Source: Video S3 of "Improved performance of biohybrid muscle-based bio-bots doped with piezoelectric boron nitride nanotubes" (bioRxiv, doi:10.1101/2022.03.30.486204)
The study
The authors build small walkers by placing engineered skeletal muscle, made from mouse C2C12 myoblasts in a Matrigel/fibrin hydrogel, around a 3D-printed PEGDA skeleton with two legs of unequal length joined by a thin bridge. They test what mixing piezoelectric boron nitride nanotubes (BNNTs) into the muscle hydrogel does to performance.

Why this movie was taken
It is a control bio-bot, without BNNTs, under electrical pulse stimulation at 4 Hz; companion movies show BNNT-loaded bio-bots and stimulation at 2 Hz. Motion was analysed at day 6 of differentiation. Single bright-field view under an upright microscope, with no fluorescent marker. Stimulation comes from two platinum rod electrodes. The overlay is from the tracking software: green text gives tracker type, frame rate (5 FPS) and time; the red box is the tracked region, chosen by the user in the first frame; the blue mark is the box centre, whose path is added with colour indicating time. The printed clock runs from 0.20 to 19.80 s, about 0.2 s per frame. No scale bar is given.

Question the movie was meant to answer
Does a control bio-bot change position during 4 Hz stimulation, and if so, how far, in what direction and how steadily?

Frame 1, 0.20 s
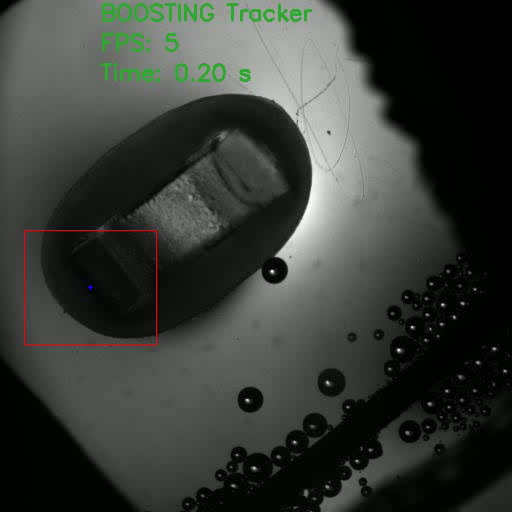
The bio-bot is a closed ring of engineered muscle stretched around a flexible skeleton. C2C12 myoblasts in the gel have fused into myotubes and, as is usual in such tissues, probably pulled the matrix tight around both legs. The band looks smooth, continuous and dark because it is thick and dense, with no visible tear. The paler bridge spans its opening, and the legs lie at the two ends; I cannot tell from above which is longer.

Each pulse should depolarise the myotube membranes, release calcium from the sarcoplasmic reticulum and drive actin-myosin shortening. The ring then pulls the legs together and bends the bridge, which springs back as calcium is pumped away. Unequal legs should grip the floor unequally, turning this symmetric squeeze into net steps. At 4 Hz a twitch has only 250 ms, so slow relaxation could reduce each stroke. This control tests what the muscle achieves without BNNTs.

At 0.20 s, bubbles crowding the electrode probably come from electrolysis, so current has likely already flowed, but one frame cannot show whether the muscle is contracted or relaxed. The tracker begins on one end of the bot. At 5 frames per second, 4 Hz twitches would alias to an apparent 1 Hz, so net drift is the safer readout.

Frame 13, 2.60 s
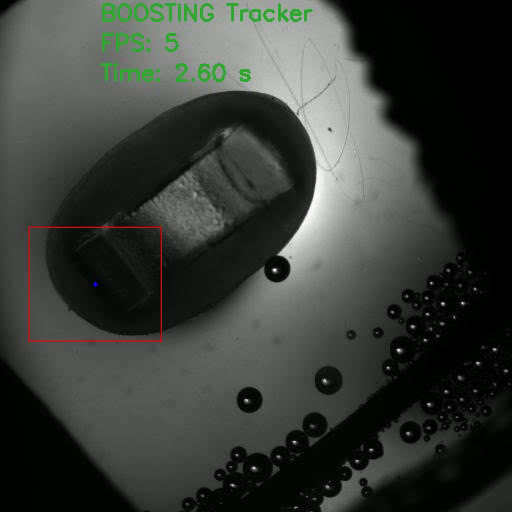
The control bio-bot is already walking: it moves along its long axis, away from the tracked end, by about 2% of its length in 2.4 s. Both ends advance, so this is travel of the whole bot rather than one end being drawn inward. The chamber wall and the settled fibres stay put, which argues against stage drift. Loose bubbles drift mostly sideways, away from the electrode, by as much as two-thirds of the bot's travel; the liquid is therefore not still, but this flow does not point along the bot's path.

The two ends move differently. The leading end creeps forward in small steps, while the tracked end first slips back, then peaks forward at 1.0, 1.8 and 2.6 s with a partial return after the first two. That pattern fits myotubes shortening and pulling the legs together, with the elastic bridge reopening them, and one leg probably sliding more easily than the other. Each swing of the tracked end is only about 0.7% of body length, and sampling is too sparse to see single twitches or judge how fully the muscle relaxes. The ring keeps its shape, with no visible lasting shortening.

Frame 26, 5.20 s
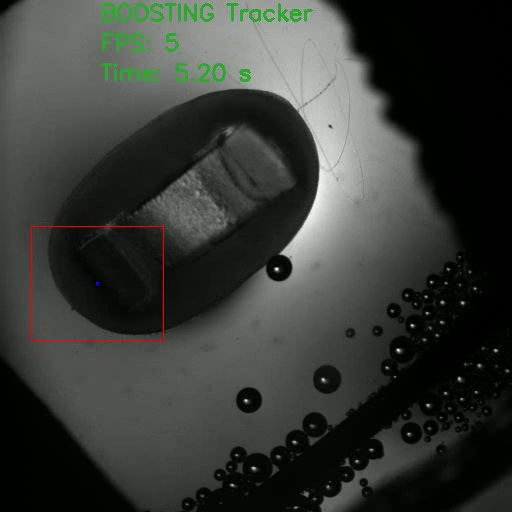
The control bio-bot keeps walking in the same direction, but more slowly: it gains about 1% of its length in 2.6 s, a little over half the earlier rate. Its two ends advance by similar amounts, so the muscle is still converting repeated twitches into travel without lasting shortening. A bubble beside the ring's flank moves forward too, but only about 60% as far as the bot, so it is slipping behind rather than riding along. Free bubbles keep drifting sideways, across the path.

The leading end creeps forward without clear reversals, and the tracked end again rocks back and forth as it gains ground, peaking every 0.8 s. This fits unequal leg friction acting as a ratchet, in which relaxation gives back much, but not all, of each squeeze.

The rocking keeps nearly the same depth while the gain per rocking cycle falls by about half. That points to less of each stroke being kept, probably through slip or drag under a leg, rather than to much weaker strokes. The frames do not show the leg contacts, so the cause stays open, and nothing here establishes fatigue.

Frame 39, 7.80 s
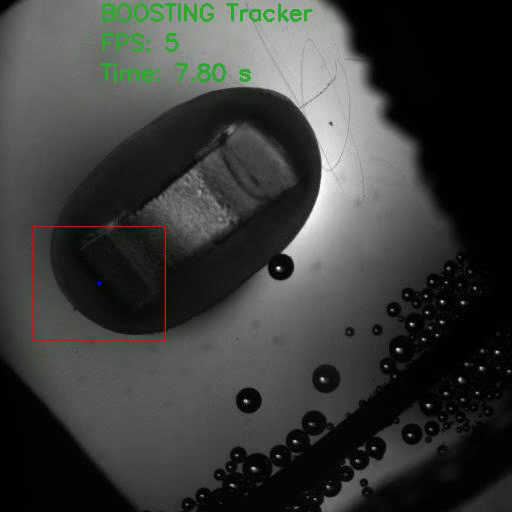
The control bio-bot keeps walking along its long axis but slows further, gaining about 0.8% of its length in 2.6 s. Its gain per rocking cycle declines to roughly a third of the starting value by about 7 s. The early slowing has therefore continued, yet the tracked end still swings about as deeply as before. This argues against rapidly failing twitches and favours poorer conversion of similar strokes into travel, probably through more slip or drag under a leg.

The tracked end is drawn inward at 5.8, 6.6 and 7.4 s, falling back after each and lying near a relaxed position at 7.8 s. The leading end barely recoils and still creeps forward. That asymmetry fits the muscle pulling mainly the trailing leg in, the bridge re-extending, and unequal grip keeping a little of each stroke. The ring does not visibly turn or stay shortened.

The bubble at its flank still moves forward more slowly than the bot, while the chamber wall holds still. A speck just ahead of the ring has been shifting forward from the start without touching the muscle; liquid pushed ahead of the bot, or an unseen strand, may carry it.

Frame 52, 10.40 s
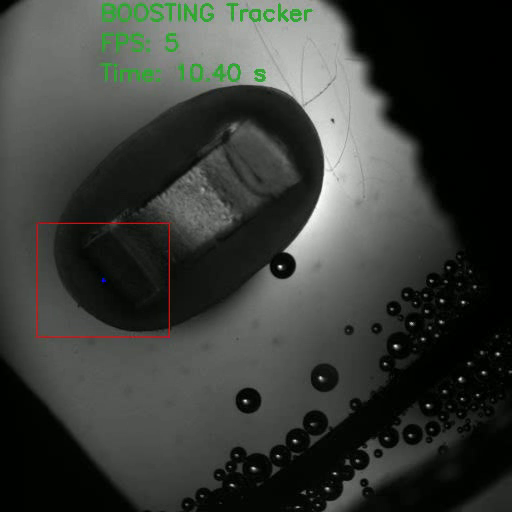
The control bio-bot picks up speed again: its leading end gains about 1.1% of body length in 2.6 s, and its gain per rocking cycle nearly doubles from its low near 7 s to about 10 s. The tracked end gains more, about 1.6%, but part of this is phase: the muscle looked relaxed at 7.8 s and is pulling that end in again at 10.4 s. The swings themselves are no deeper than before, so the recovery probably reflects a better foothold or less drag rather than stronger twitches. Recovery also argues against progressive fatigue.

The tracked end moves in by 8.2 s, slips back by 8.6 s, goes in again at 9.0 and 9.8 s, with partial returns between. The leading end never clearly retreats. Myotube shortening still appears to drag the trailing leg inward, with the re-extending bridge and unequal grip probably converting that into steps.

The ring advances over the fibre lying at its leading edge; the exposed part of that fibre stays in place, a useful fixed mark for the bot's own travel. The speck ahead keeps moving forward without contact, so the cause of its motion remains uncertain.

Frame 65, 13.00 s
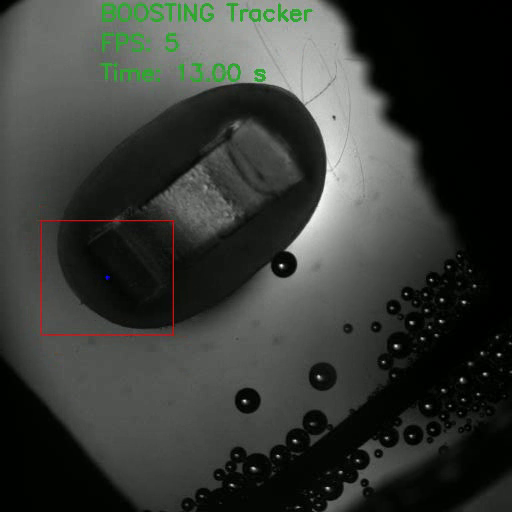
The control bio-bot is still walking the same way at its recovered pace: its leading end gains about 1.1% of body length in 2.6 s. The tracked end gains slightly more because it is caught at an inward point, with the legs momentarily closer. That difference is mostly twitch phase, not proven lasting shortening.

The tracked end goes in at 10.6, 11.4, 12.2 and 13.0 s and slips back at 11.0, 11.8 and 12.6 s, while the leading end only creeps forward. This 0.8 s cycle has held since the start: exactly four frames. It would fit 4 Hz twitches if the camera really ran near 5.3 frames per second. A companion control driven at 2 Hz shows the rhythm and harmonic expected for 2 Hz at that same rate. The myotubes are therefore probably following the stimulator. Each apparent cycle would then span three twitches and run backward in time, so the order of squeeze and release within it cannot be read.

The flank bubble again advances less than the bot, while free bubbles drift mainly sideways. Travel shows no sign of progressive fatigue.

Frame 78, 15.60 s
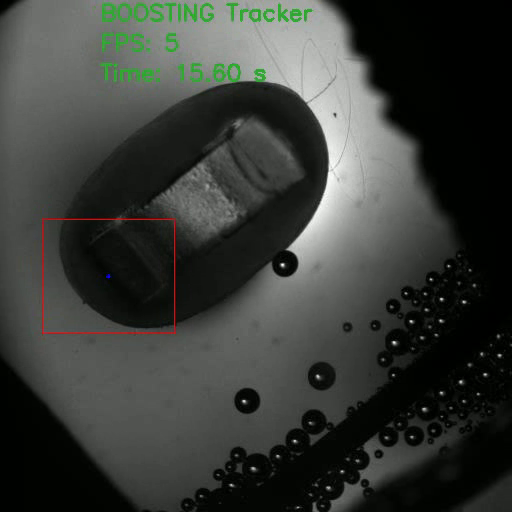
The control bio-bot keeps walking in the same direction at almost the same pace, a touch slower: its leading end gains about 0.9% of body length in 2.6 s. The tracked end gains about 0.7%, because it is caught fully drawn in at 13.0 s but already easing out at 15.6 s. Matched inward points at 13.0 and 15.4 s give about 0.9%. The close leg spacing at 13.0 s therefore belongs mainly to the squeeze and opens again; little lasting tension from incomplete relaxation is evident in this interval.

The tracked end slips back by 13.4 s, comes in at 13.8 s, slips back by 14.2 s, then goes in at 14.6 s and again at 15.4 s, with a return between. The leading end creeps forward without clear recoil. The muscle and bridge thus still seem to trade squeeze for re-extension while unequal grip keeps part of each stroke.

Bubbles along the electrode have rearranged, probably as electrolysis adds gas, consistent with ongoing stimulation. The speck ahead advances with the bot, while free bubbles drift mostly across the path, so bulk flow along the path does not explain the walking.

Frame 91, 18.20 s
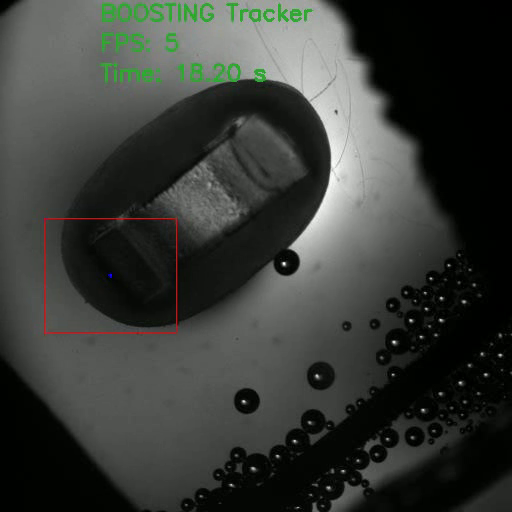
The control bio-bot is still walking forward: its leading end gains just under 1% of body length in 2.6 s and the tracked end slightly less. Adding the intervals gives nearly 8% of its length in 18 s, from a fast start through a slow spell near 7 s to a partial recovery. The gain per cycle is now easing again, but the tracked end swings as deeply as before. The myotubes therefore appear to keep producing similar strokes, although travel does not measure force directly.

The tracked end goes in at 16.2, 17.0 and 17.8 s, falling back after each, so the rocking continues without a pause and lies in a relaxed part of its cycle at 18.0 to 18.2 s. The leading end keeps creeping forward. The legs look farther apart than at 15.6 s because of that phase. Averaged over whole cycles, their spacing has in fact narrowed slightly since the start, by less than half of one stroke, so a small residual tension or tilt cannot be excluded.

The speck ahead still advances and the ring slides over the stationary fibre; free bubbles drift a little across the path.

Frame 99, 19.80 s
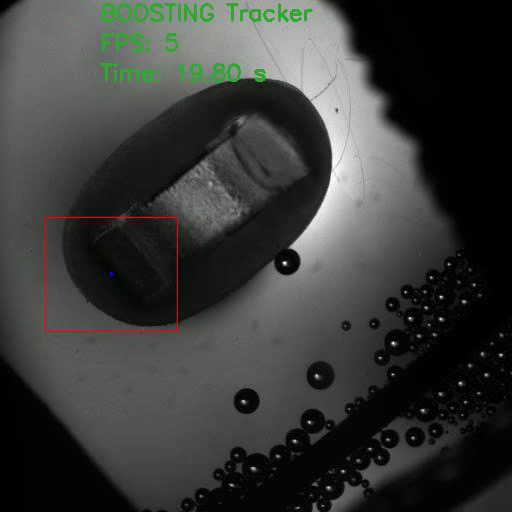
The control bio-bot walks forward to the end of the recording, its leading end gaining about 0.5% of body length in 1.6 s, similar to the preceding seconds. The tracked end is drawn in by 18.6 s, slips back at 19.0 s, is furthest in at 19.4 s and then eases out. The leading end shows no clear recoil. The myotubes therefore still appear to shorten and relax enough for the bridge to re-extend, with unequal grip probably keeping part of each stroke. The speck ahead advances too, while free bubbles hardly move forward.

Over the whole movie, the muscle carries the bot roughly 8% of its length along its long axis, turning only about 1 degree. Progress is persistent but not even: a fast start, a slowing to about a third of that pace near 7 s, a partial recovery by 10 s, then a gentle decline. Stroke depth stays nearly constant throughout, so changing grip or drag is a likelier cause than fatigue. Lasting shortening is at most about 0.4% of body length. The muscle can thus produce slow directed walking without BNNTs; its regular rhythm fits pacing at 4 Hz, though no unstimulated period is shown.

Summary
The engineered muscle ring moves its skeleton by repeated squeezing. Pulses should trigger myotube calcium release and shortening, drawing the legs together; the bridge springs back as the muscle relaxes. Leg asymmetry probably makes grip unequal, so each cycle keeps a small step. The frames show the resulting motion, not calcium or the legs' contact with the floor.

The control bio-bot travelled along its long axis with the tracked end trailing. It gained nearly 3% of its length by 5.2 s, about 2% more by 10.4 s, another 2% by 15.6 s and just over 1% by 19.8 s, roughly 8% in all. The trailing end drew in and slipped back in a regular four-frame cycle, about 0.7% of body length deep, while the leading end crept forward. The ring turned by only about 1 degree. Its cycle-averaged length fell by at most about 0.4%, roughly half a stroke.

The stationary chamber wall and fibre rule out stage drift. Some free bubbles moved up to half as far as the bot, mostly sideways relative to its path. Flow could contribute, but a uniform current does not explain the walking.

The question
Yes: the control bio-bot changes position, by about 8% of its length in 19.6 s, along its long axis toward the untracked end. If the companion movies' scale applies, that is about 0.6 mm, or 0.03 mm/s. The frames at 0.20, 5.20, 10.40, 15.60 and 19.80 s show both ends displaced by similar amounts. Net progress never stops but is uneven: fastest at first, about a third of that near 7 s, partly recovered by 10 s, then gently declining.

The movie answers direction and relative distance clearly. The camera cannot resolve single 4 Hz twitches, but the rocking keeps one constant rhythm. It fits 4 Hz aliased by a camera running near 5.3 frames per second, and a companion control at 2 Hz shows the rhythm expected for 2 Hz at that rate. Pacing by the pulses is therefore well supported, though no unstimulated period is shown. One bot cannot show typical control performance or the effect of BNNTs.

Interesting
1. The trailing end rocks about five times as far as the leading end, and the bridge moves by intermediate amounts. The leading leg may act as an anchor while muscle pulls the other leg in, or the skeleton may bend unevenly. The asymmetry is fairly certain, its cause is not. High-speed side views, and swapping leg friction, would test this.

2. Travel per cycle falls by about two-thirds and then partly recovers, while stroke depth hardly changes. This makes changing grip or drag more likely than weaker twitches, though sparse sampling could hide changes in twitch shape. Recording force and leg contact from pulse onset, with rests and restarts, would separate these.

3. The bot's long axis lies nearly parallel to the visible electrode, so the field may cross the ring's long sides; earlier bio-bots were also stimulated with current perpendicular to their long axis [PMC5476614]. If myotubes run along those sides, transverse excitation could recruit fewer fibres. The orientation is clear; field direction and recruitment are guesses. Rotating the bot at matched field strength, with calcium imaging and myosin staining, would test this.

